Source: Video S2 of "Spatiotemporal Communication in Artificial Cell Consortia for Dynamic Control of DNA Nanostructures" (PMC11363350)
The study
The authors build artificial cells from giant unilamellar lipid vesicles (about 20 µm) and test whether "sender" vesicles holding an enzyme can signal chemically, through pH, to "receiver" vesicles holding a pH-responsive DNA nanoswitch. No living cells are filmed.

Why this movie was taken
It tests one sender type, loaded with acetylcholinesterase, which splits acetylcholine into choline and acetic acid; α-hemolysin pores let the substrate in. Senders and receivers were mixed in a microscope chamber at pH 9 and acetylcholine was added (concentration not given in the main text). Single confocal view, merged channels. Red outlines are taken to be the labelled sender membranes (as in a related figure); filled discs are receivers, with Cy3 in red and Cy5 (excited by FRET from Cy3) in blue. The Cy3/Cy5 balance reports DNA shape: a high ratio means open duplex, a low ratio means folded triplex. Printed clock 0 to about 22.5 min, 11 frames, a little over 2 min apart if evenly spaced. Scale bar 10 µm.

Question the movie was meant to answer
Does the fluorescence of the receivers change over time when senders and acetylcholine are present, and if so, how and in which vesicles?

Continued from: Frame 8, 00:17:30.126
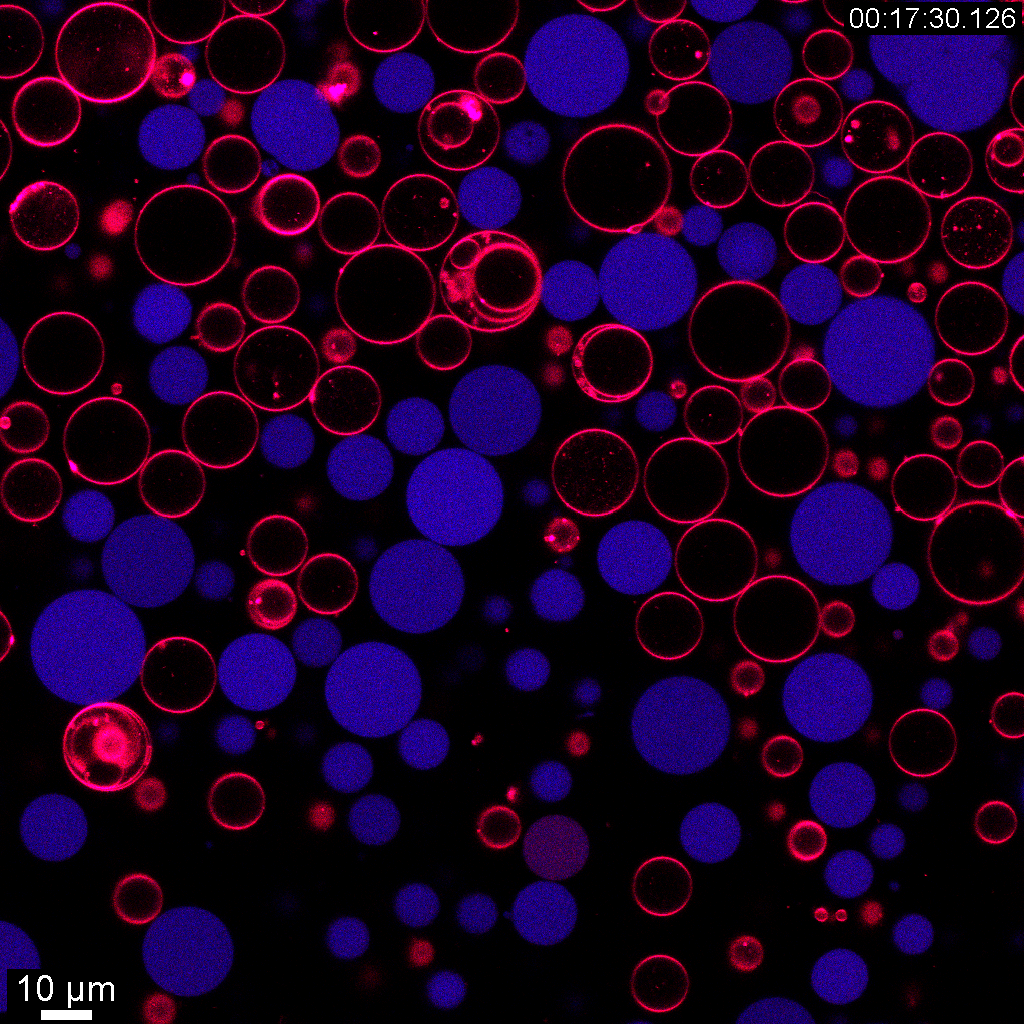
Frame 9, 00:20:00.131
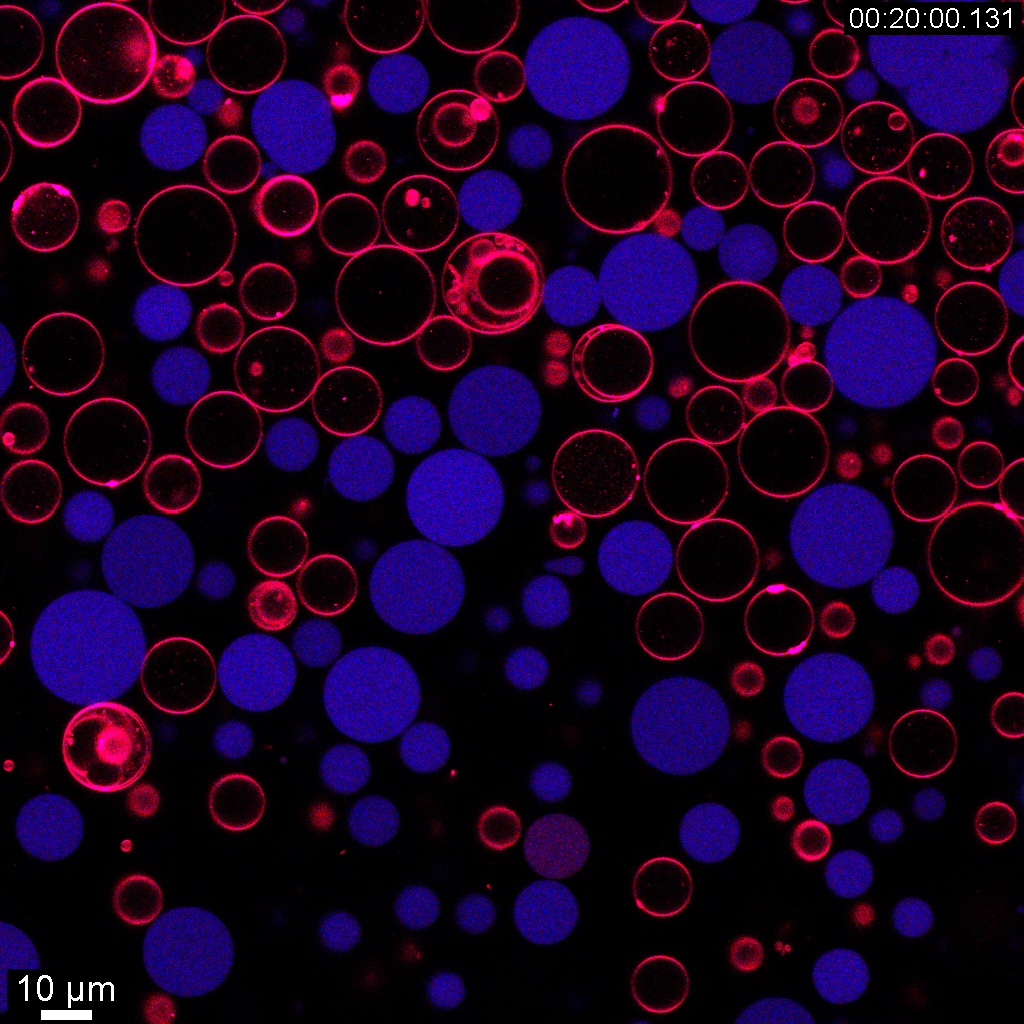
The receivers remain at their plateau, with DNA folded as triplex and no clear change in Cy3/Cy5 balance, so the acidified state has now lasted about 7.5 min. The exceptional receiver still keeps its high Cy3 share, in line with a defect of its own.

The clearest change is in a sender. Between the same neighbours, a large vesicle has given way to one about a fifth narrower, carrying two bright membrane patches. If it is the same vesicle, it has lost nearly half its volume, and the surplus bilayer has probably gathered into those patches. Osmotic water loss or a brief rupture that resealed could do this. Similar patchy replacements seen earlier now look more like shrinkage than exchange, though 2.5 min between frames cannot exclude exchange. Enzyme could escape in a rupture, but enzyme is not labelled here, and saturated receivers close by show no response.

A small DNA-holding vesicle appears teardrop-shaped, perhaps flaccid or moving during the scan.

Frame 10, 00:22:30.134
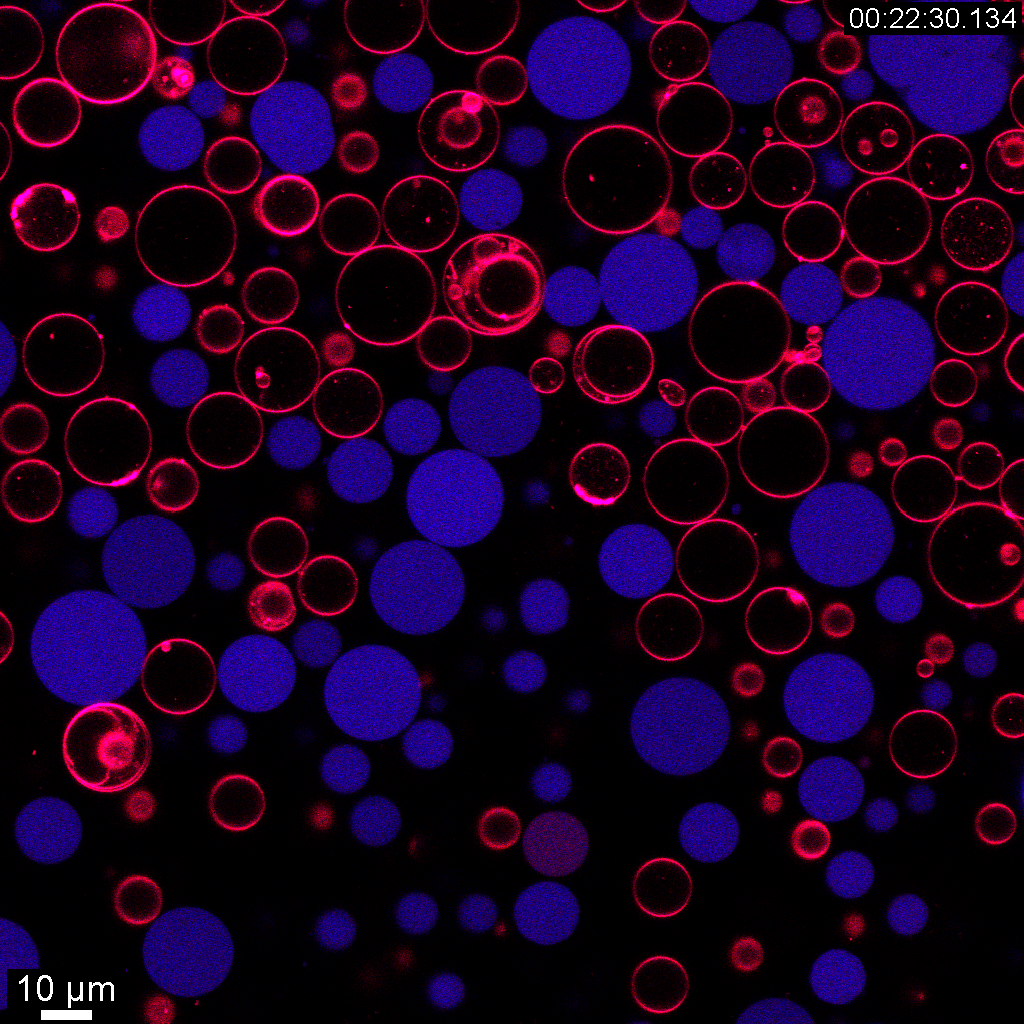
The receivers end the movie still at their plateau, with DNA folded as triplex. Their Cy3/Cy5 ratio has been flat for the last 5 min, after slipping by only about 6% in the 5 min before that. The exceptional receiver keeps its high Cy3 share to the end.

Another sender has apparently shrunk. Beside the same neighbours, a speckled vesicle has given way to one about 30% narrower, still speckled but with a thick membrane patch. The shared speckling favours one vesicle that lost roughly two thirds of its volume and gathered surplus bilayer, though the small, already shrunken sender that sat below it is gone and may have added to the patch. The sender that seemed to shrink last time stays near its new size, as expected if its membrane resealed; its two patches now appear as one, through merging or rotation.

Overall, nearly all receivers switched within about 10 min, almost together apart from a lag of well under a minute across the field, consistent with acid signalling through a shared medium. Enzyme-free and substrate-free controls would be needed to assign that acid to the senders.

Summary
Sender vesicles hold acetylcholinesterase, and α-hemolysin pores let acetylcholine in. The enzyme splits acetylcholine into choline and acetic acid, which should lower the pH of the medium and then of the receiver lumens. There, protonation folds the DNA nanoswitch from open duplex to triplex, bringing Cy3 and Cy5 closer and raising FRET. At 0 min, receivers showed strong Cy3 beside Cy5, as expected for mostly open DNA at pH 9. The Cy3/Cy5 ratio shifted slightly by 2.5 min (about 11% of the final response), then fell sharply by 5 min (about 75%), less by 7.5 min (93%) and only a little more by 10 min (97%). It crept down a few percent more until about 17.5 min and was flat to 22.5 min. This slow start, steep drop and levelling fits acid first using up buffer, then crossing a cooperative switch's folding range, though 2.5 min sampling resolves the curve poorly. The receivers kept their DNA and their size, with the medium dark, while several senders apparently shrank or collapsed.

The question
Yes, the receivers' fluorescence changes. Cy3 falls to about a quarter of its starting level while Cy5 rises by about a quarter, reporting duplex-to-triplex folding rather than bleaching. The change is clear between 0 and 5 min, nearly complete by 10 min, and stable afterwards. It occurs in nearly all receivers, beside senders or far from them, large or small, but with a slight gradient: one side of the field leads the other by roughly 15 to 20 s. One receiver, seen in focus from 12.5 min, keeps a high Cy3 share. Sender membranes keep their signal, so a general loss of Cy3 detection is unlikely. In the paper's urease-sender movie, receivers begin with a low ratio, stay there for about an hour of imaging and then switch the opposite way; with both sender kinds present they fold and then reopen. Folding is therefore reversible. The movie answers the question clearly for whether, how and where the signal changes. It answers only partly for cause: without enzyme-free and substrate-free controls, it cannot assign the acid to the senders, and it does not measure pH.

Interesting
1. *Some senders apparently shrink or collapse and gain bright membrane patches* (by 5, 10, 12.5, 17.5, 20 and 22.5 min), typically becoming a fifth to a third narrower; one that crumpled by 5 min gave way to a compact clump by 7.5 min. Tracked receivers keep their diameter (median change about 1%). Pores or reaction products might cause osmotic stress, or rupture and resealing. Confidence: moderate for shrinkage, low for cause. Test: image every second with a lumen dye and labelled enzyme, omitting pores, enzyme or substrate in turn.

2. *One receiver keeps its high Cy3 share for 10 min beside a folded neighbour.* Its ratio stays near 0.7, against 0.25 to 0.27 elsewhere. It could hold defective or differently labelled DNA, strong internal buffer, or an unusually tight membrane. Confidence: high that it differs, low on why. Test: add a proton ionophore or strong acid, bleach Cy5 to measure FRET, and include a second pH dye.

3. *Receivers respond almost together whatever their distance from senders, yet with a smooth lag across the field.* At 5 min those on one side were 78% switched, those on the other 71%, while receivers touching senders were not ahead. A shared medium, with acid or substrate building up slightly earlier on one side, may set the pace rather than membrane crossing. Urease vesicles are likewise synchronised by their fast-exchanging product (PMC9007528). Confidence: high for the lag, low for its cause. Test: faster imaging while varying sender density, buffer, chamber geometry and the side from which substrate is added.

